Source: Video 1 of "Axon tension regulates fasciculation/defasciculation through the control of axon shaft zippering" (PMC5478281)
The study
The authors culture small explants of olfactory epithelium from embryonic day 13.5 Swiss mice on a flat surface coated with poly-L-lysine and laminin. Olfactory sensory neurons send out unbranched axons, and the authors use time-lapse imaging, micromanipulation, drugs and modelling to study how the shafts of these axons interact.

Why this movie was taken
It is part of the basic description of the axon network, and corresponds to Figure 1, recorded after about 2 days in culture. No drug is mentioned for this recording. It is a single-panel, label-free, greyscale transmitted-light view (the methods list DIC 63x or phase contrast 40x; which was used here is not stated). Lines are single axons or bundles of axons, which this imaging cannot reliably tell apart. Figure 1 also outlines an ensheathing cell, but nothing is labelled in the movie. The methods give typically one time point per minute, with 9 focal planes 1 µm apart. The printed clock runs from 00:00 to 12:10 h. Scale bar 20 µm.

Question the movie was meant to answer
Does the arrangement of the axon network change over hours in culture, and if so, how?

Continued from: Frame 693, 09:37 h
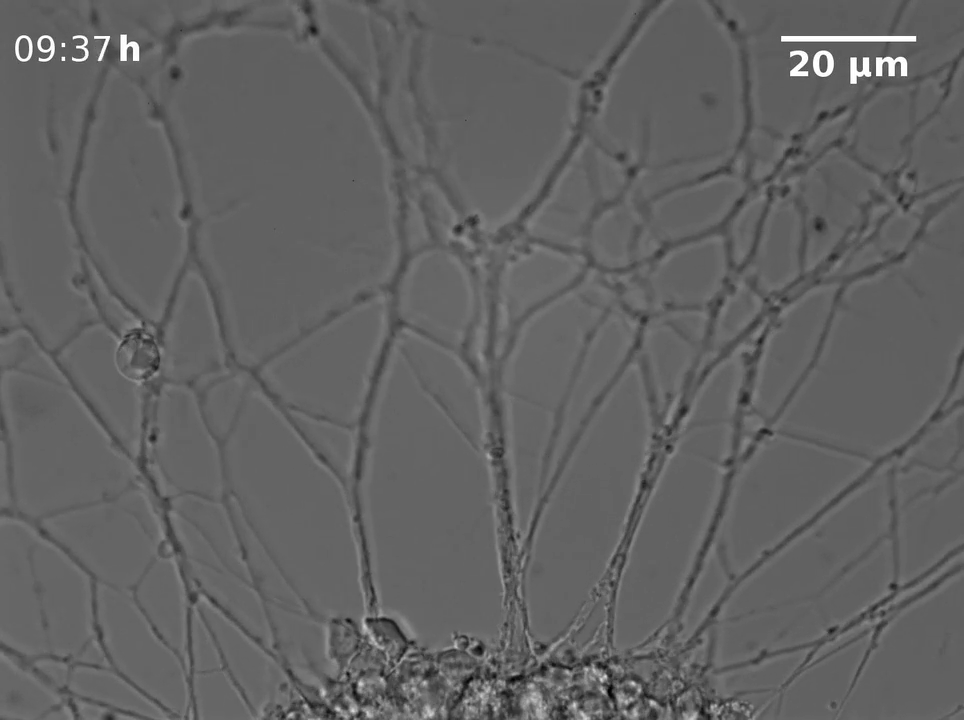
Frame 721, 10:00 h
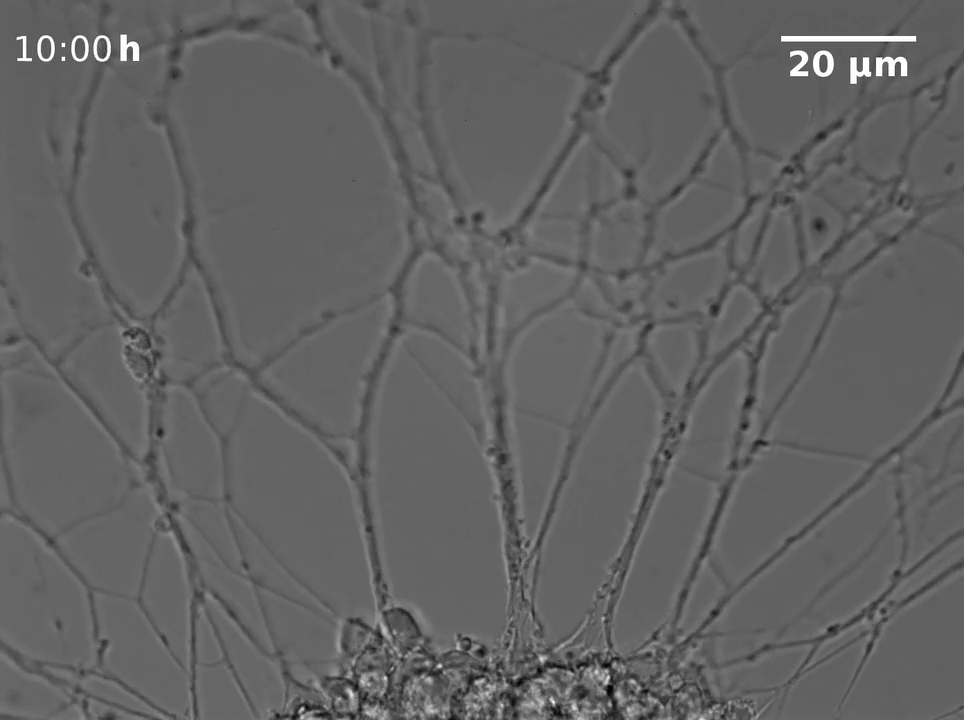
Zippering now runs between the central and oblique bundles, where it can be followed almost directly. Two thin shafts that parted low beside the central bundle come together into one, and their fork travels roughly 10 µm outward, mostly between 09:48 and 09:57. That is about 1 µm/min, at the upper end of the typical range for spontaneous zippering in this culture system [PMC4699001]. A faint crossing thread kinks one shaft before the fork passes outward, so side tension probably resists pairing until adhesion gains more contact. On the far side of the bundle left of the central one, a thin thread likewise closes onto a side arm, its branch point sliding about 9 µm toward the bundle between 09:53 and 10:00. The side arm of the oblique bundle meets it about 4 µm farther out, probably by the same process.

The swollen large cell stays spherical until 09:48, then within two minutes collapses into a narrow, granular, lumpy body. Swelling followed by abrupt collapse suggests membrane rupture, which is typical of lytic death [PMC6994697], and makes division unlikely. Zippering elsewhere continues regardless.

At the explant edge, the angular cell rounds up again, and the left bundle's foot shifts about 3 µm toward the central bundle, probably carried by moving edge cells.

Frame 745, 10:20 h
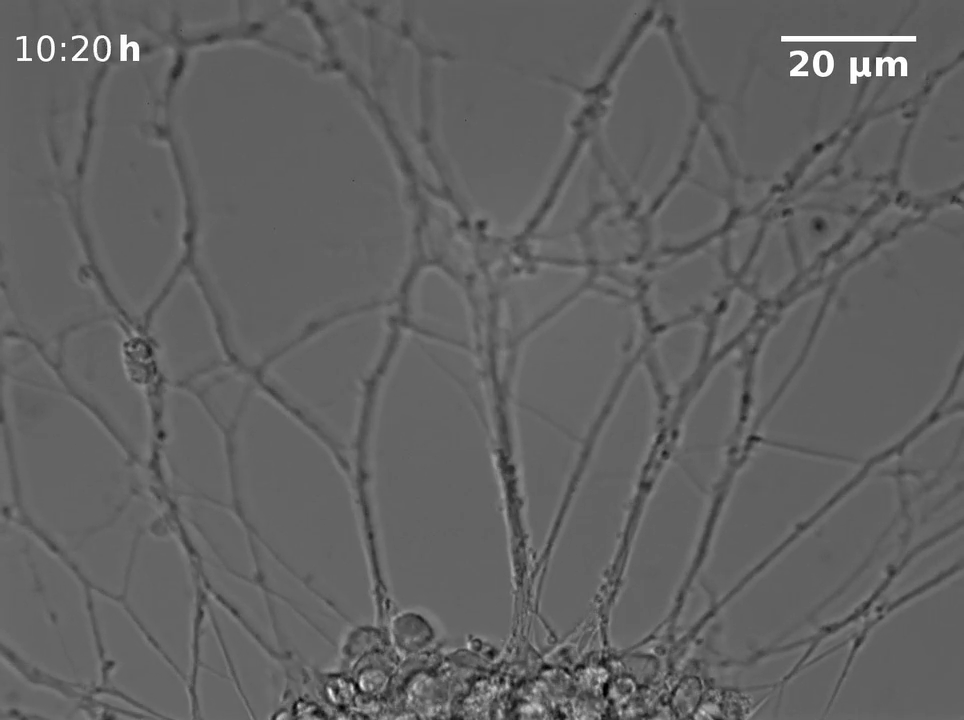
Zippering now completes contacts on either side of the junction that feeds the oblique bundle. The arm bordering the small triangle beyond this bundle was held off it by a narrow slit, about 4 µm long; the slit closes between about 10:03 and 10:15, so arm and bundle run as one shaft, while the fork at the slit's outer end moves no more than 1–2 µm. Adhesion thus seals a gap between two existing contacts here, although slightly softer focus could hide a last trace. Between the central and oblique bundles, the fork of the newly paired shafts moves on outward by several micrometres, and the unpaired end of the thinner shaft shortens to a stub; it seems to have lost its outer link. Just beyond the triangle, tangled threads resolve into a short, distinct shaft reaching the next distal strand, probably by pairing, though retraction or refocusing could contribute. The curved thread leading toward the central bundle straightens, as tension would predict.

At the oblique bundle's foot, the leg splayed toward the central bundle frays into finer strands but remains attached, so the foot stays splayed.

The collapsed large cell stays granular, without dividing or moving, which strengthens the case for death. The edge cell beside the left bundle's foot rounds fully and shifts about 2 µm off the axons, suggesting weaker adhesion.

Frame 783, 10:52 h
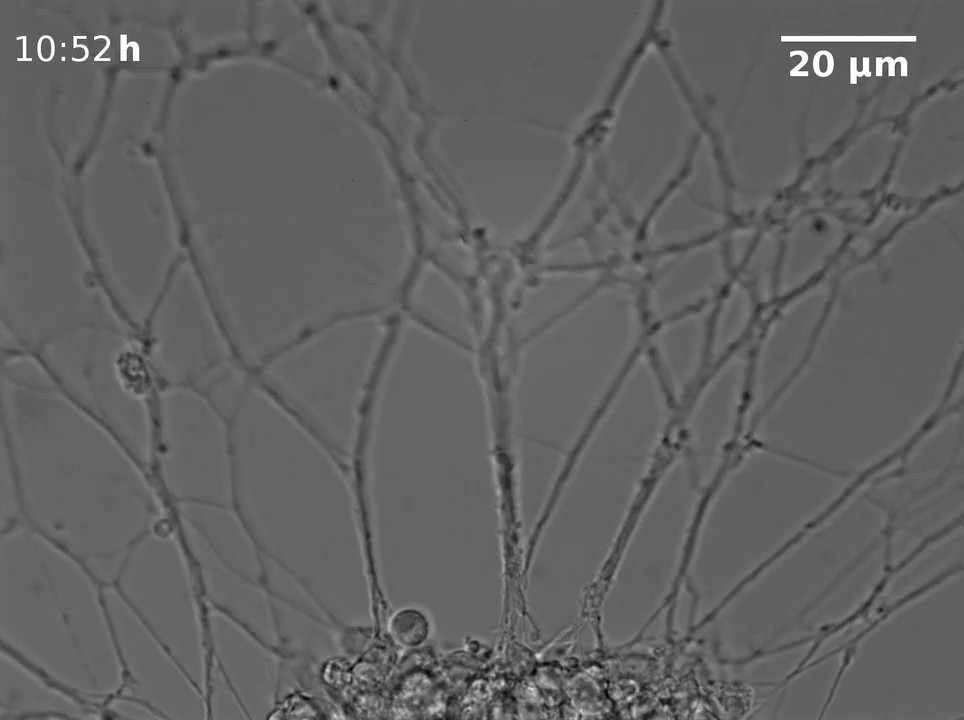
Unzipping and side pulls now reshape the junctions that feed the oblique bundle. The shaft running toward the central bundle shares a short stem, about 4 µm long, with the oblique bundle's arm. That stem lasts until about 10:40, then shortens until by 10:52 the shafts meet at a near four-way crossing, so the diverging pull probably outweighs adhesion there. Lower down, a thin crossing thread kinks the same shaft increasingly until about 10:40; the shaft then straightens by about 10:47 with the thread still attached, as expected for an axon under tension once a side load eases.

Beyond the central bundle, a loop of fine threads shrinks, leaving a more direct link to the low band, which straightens; pairing, retraction or defocus could each remove threads.

At the oblique bundle's foot, strands remain splayed, and the leg toward the central bundle becomes distinct again, so adhesion has still not gathered the bundle's base into one shaft.

The collapsed large cell stays granular and drifts only about 2 µm, still consistent with death. The flat edge cell softens but remains in place, while its neighbour rounds into a smooth sphere about 5.5 µm across.

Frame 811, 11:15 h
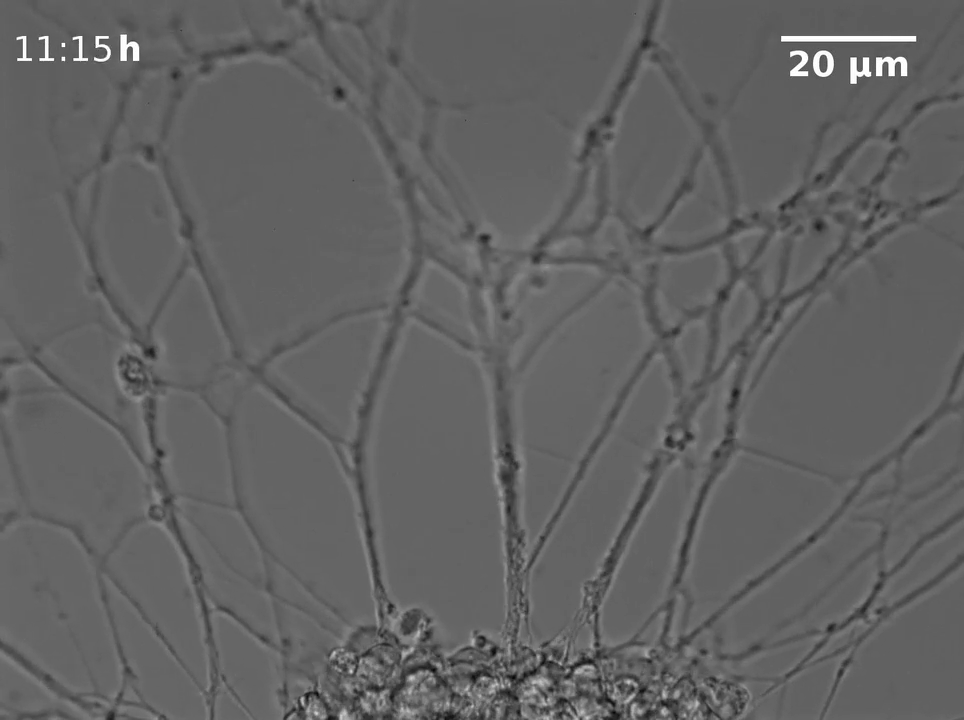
Zippering under tension now tightens the outer neighbour of the oblique bundle. This shaft stays kinked where a thin side thread attaches until about 11:10, then becomes nearly straight by 11:15. In the same few minutes, the slender shaft along its outer flank draws in and their meeting point moves roughly 7 µm outward. Probably the side load eased, and adhesion then held the two together. The shaft running toward the central bundle shows a similar response: it kinks toward the oblique bundle by about 11:02, where a faint thread is attached, and is nearly straight again by 11:12. The near four-way crossing stays almost in place, so its unzipping has paused. Farther out, loose threads resolve into a distinct shaft bordering a small triangle, probably by pairing, though refocusing may contribute.

Strands at the central bundle's foot gather into a cleaner base, while the oblique bundle's foot remains splayed.

The round edge cell beside the left bundle collapses within about two minutes, between 11:03 and 11:05, into a smaller, irregular body. This repeats the large cell's rounding and abrupt shrinkage, so its rounding, which I read as weaker adhesion, more likely preceded death. The network keeps remodelling regardless.

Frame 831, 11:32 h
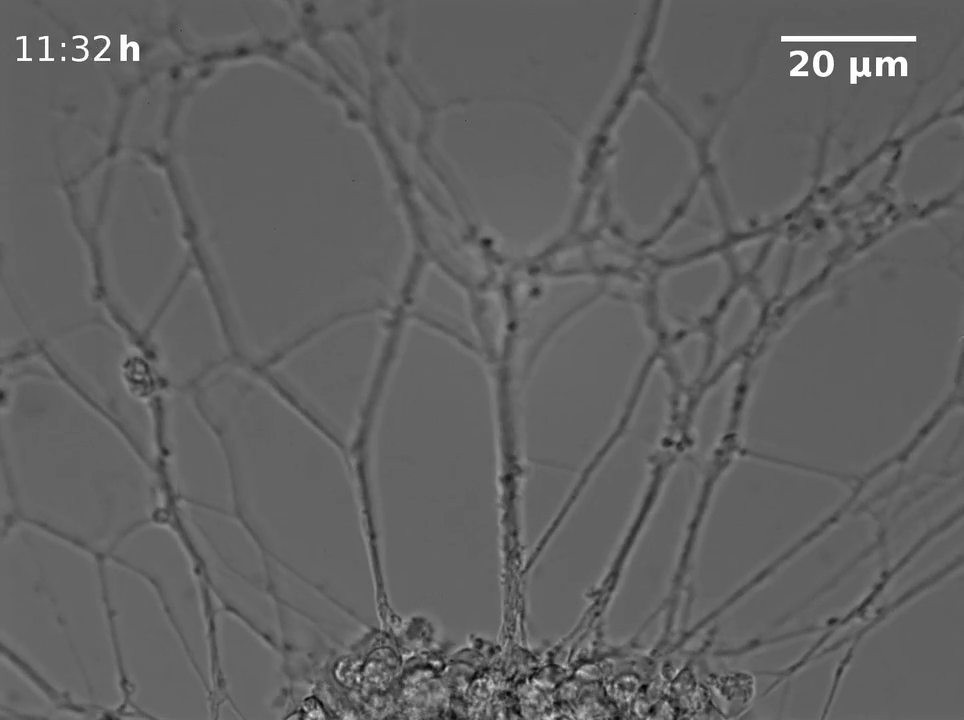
Zippering continues where it was already under way, while a new side load distorts a neighbouring shaft. The slender shaft on the outer flank of the oblique bundle's neighbour closes its remaining narrow gap by about 11:23. Farther out, two forks whose stems lie on their distal side move roughly 3–6 µm toward the explant, lengthening those stems. Zippering can therefore advance inward as well as outward, presumably depending on how the arms' tension balances adhesion.

The shaft running toward the central bundle first bows gently, then by 11:30 kinks a couple of micrometres toward the oblique bundle, where a faint thread seems to attach. Its earlier straightening was thus temporary, and even a very thin contact can probably bend a taut shaft.

At the oblique bundle's foot, the strands draw closer in line with the shaft, but a steep outer leg remains, although fainter, so the base is still not gathered into one. The collapsed edge cell shrinks further, consistent with death, while the large cell remains granular and nearly stationary.

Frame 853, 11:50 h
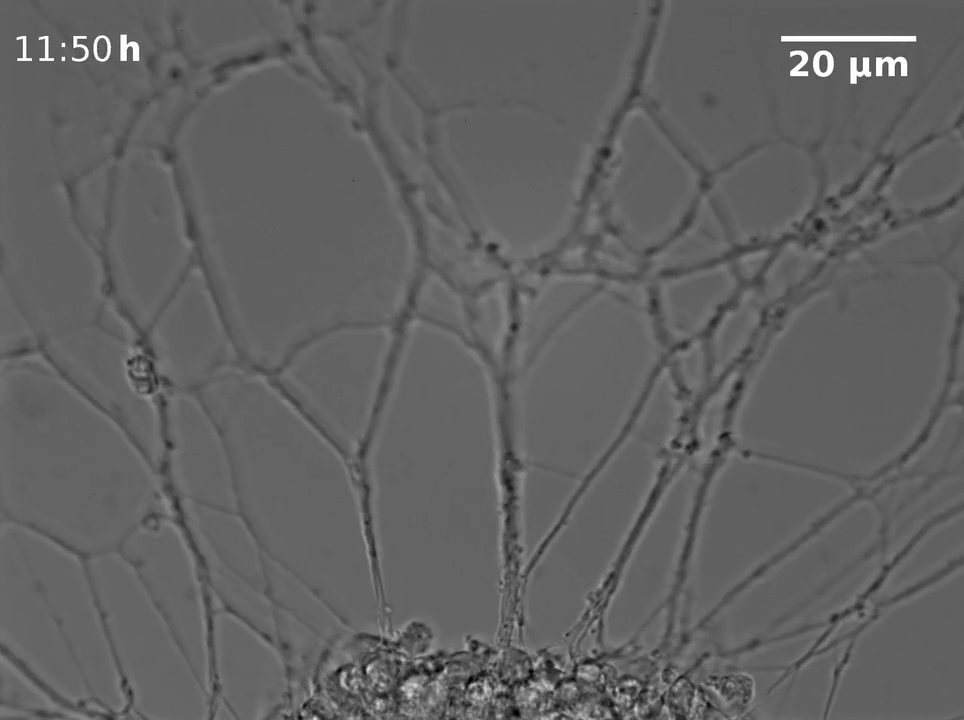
Zippering under tension now acts on the thin side network left of the large cell's bundle. Two threads that parted at one junction come to share a stem 4–5 µm long, with their fork displaced toward that bundle. Meanwhile the small round body attached there is drawn 1–2 µm off the bundle, as expected if the paired threads pull it sideways.

Beyond the oblique bundle, the distal fork moves another 3 µm or so toward the explant. Its stem is longest, about 4 µm, near 11:42 and then shortens to 1–2 µm by 11:50, because the arms beyond it also draw inward. A thin outer arm, steep at first, swings to a shallow, curved course from about 11:40 and closes a rounded polygon; its changed pull probably unzips the stem from its outer end. Below the fork, a stepped course becomes a nearly straight line continuing the shaft that runs toward the central bundle, consistent with axons shortening under tension.

The oblique bundle's foot keeps its separate legs. The collapsed large cell remains granular and nearly stationary, so these changes do not need its movement.

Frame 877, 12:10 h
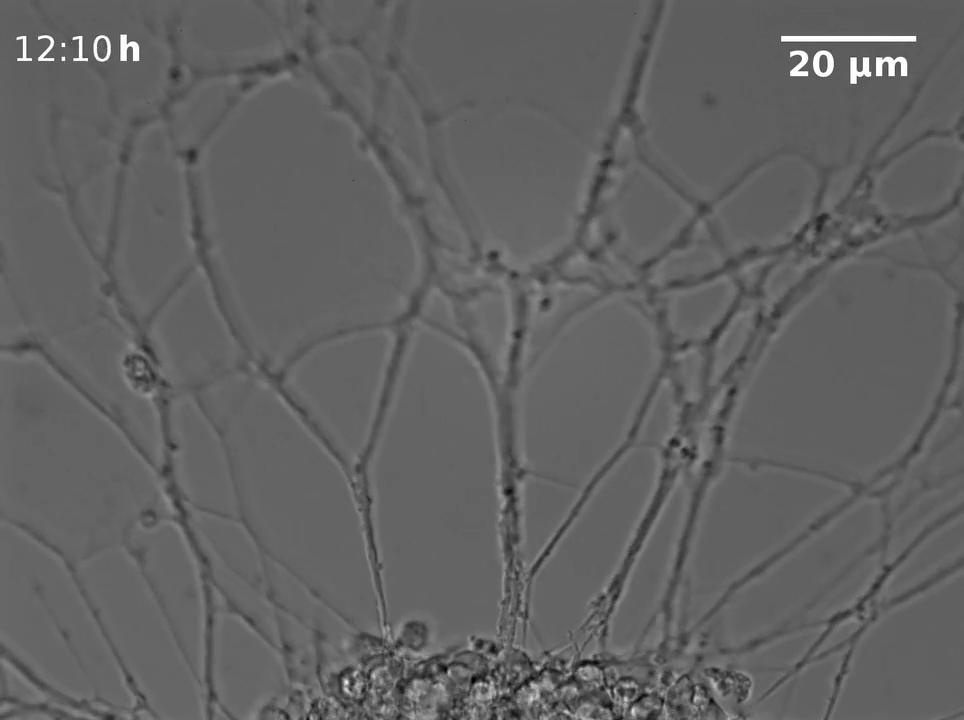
Tension and adhesion are still rearranging the network as the recording ends. Beyond the oblique bundle, the shortened distal stem is lost by about 11:55–12:00, leaving a four-way crossing that is carried another 3–4 µm toward the explant, while a crossing below it shifts up to 3 µm the same way. The shared stretch does not lengthen, so an inward pull through the connected shafts explains this better than further zippering. The outer neighbour also draws 1–2 µm closer to the oblique bundle, leaving its side thread more bowed.

The shaft running toward the central bundle kinks again from about 12:00, a few micrometres toward the oblique bundle, where a thin thread joins them. In the distal left mesh, a node moves about 3 µm toward the central bundle as a crossing thread disappears, perhaps because losing that contact shifted the force balance.

Fine legs still splay at the oblique bundle's foot, and the large cell's remains barely move. Across the movie the network coarsens overall, but its contacts stay reversible, and zippering outweighs unzipping without ending it.

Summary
Olfactory sensory axons form a network whose shafts keep regrouping after they are laid down. Adhesion probably holds neighbouring shafts together while tension straightens and shortens them, so forks move as shafts zipper or unzip. At 00:00 the axons formed a fine mesh of small polygons, with only some thicker shafts near the explant. In the mesh beyond the central bundle, detectable line length fell from about 950 µm at 01:02 to 680 µm at 05:37 and 300 µm at 12:10, as fewer, thicker bundles enclosed larger spaces. Near the explant the fall was smaller and came mostly after 04:05. Contacts stayed reversible: a shaft came free from the central bundle's flank by about 05:00. From 09:10 to 12:10, zippering, unzipping and sideways pulls continued around the oblique bundle; one fork travelled about 10 µm, mostly between 09:48 and 09:57. A large cell migrated along the axons in bursts, then swelled and collapsed around 09:50, probably dying. An edge cell briefly climbed a bundle, by 07:43, and withdrew. Remodelling continued after both events.

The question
Yes: the network coarsens over about 12 hours, probably mainly as existing shafts zipper into fewer, straighter bundles. The movie answers clearly that the arrangement changes: compare the fine mesh at 00:00 with the larger polygons at 05:37, 09:10 and 12:10. It answers only partly how. Individual forks can be followed in places (09:48–10:00, 11:15–11:32), at about 1 µm/min for the fastest, and unzipping is also visible (09:20–09:27, 10:40–10:52, 11:42–12:00). Elsewhere, merging, retraction and focus shifts look alike, bundles cannot be told from single axons, thin or blurred axons are undercounted, and nothing here measures adhesion or tension. Coarsening is uneven, with more mesh left beyond the oblique bundle, and the network has not settled by 12:10.

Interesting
1. The band beyond the central bundle moves toward the explant with its attached bodies (06:07–08:40), and lies lower still at 12:10. This could mean net inward tension from axons or explant. The movement is fairly certain; its cause is not. Cutting a bundle by laser while tracking beads on the shafts, with and without blebbistatin, would test it.

2. The large cell, and later an edge cell, become spherical and then collapse within about two minutes (about 09:50 and 11:03–11:05); the large cell first swells from about 5 to 7 µm. Swelling and rupture are typical of lytic death [PMC6994697], so death is likely, but the cell types are unknown, and the light or the culture's condition may contribute. Live caspase and membrane-integrity dyes, cell-type markers and a low-light control would help.

3. Thin threads kink much thicker shafts, which straighten when the pull eases (10:40–10:47, 11:02–11:15). Weak side contacts may therefore set where zippering stalls. I am moderately confident of the kinks, less of the stalling. Cutting single threads and watching nearby forks, with sparsely labelled axons, would test this.

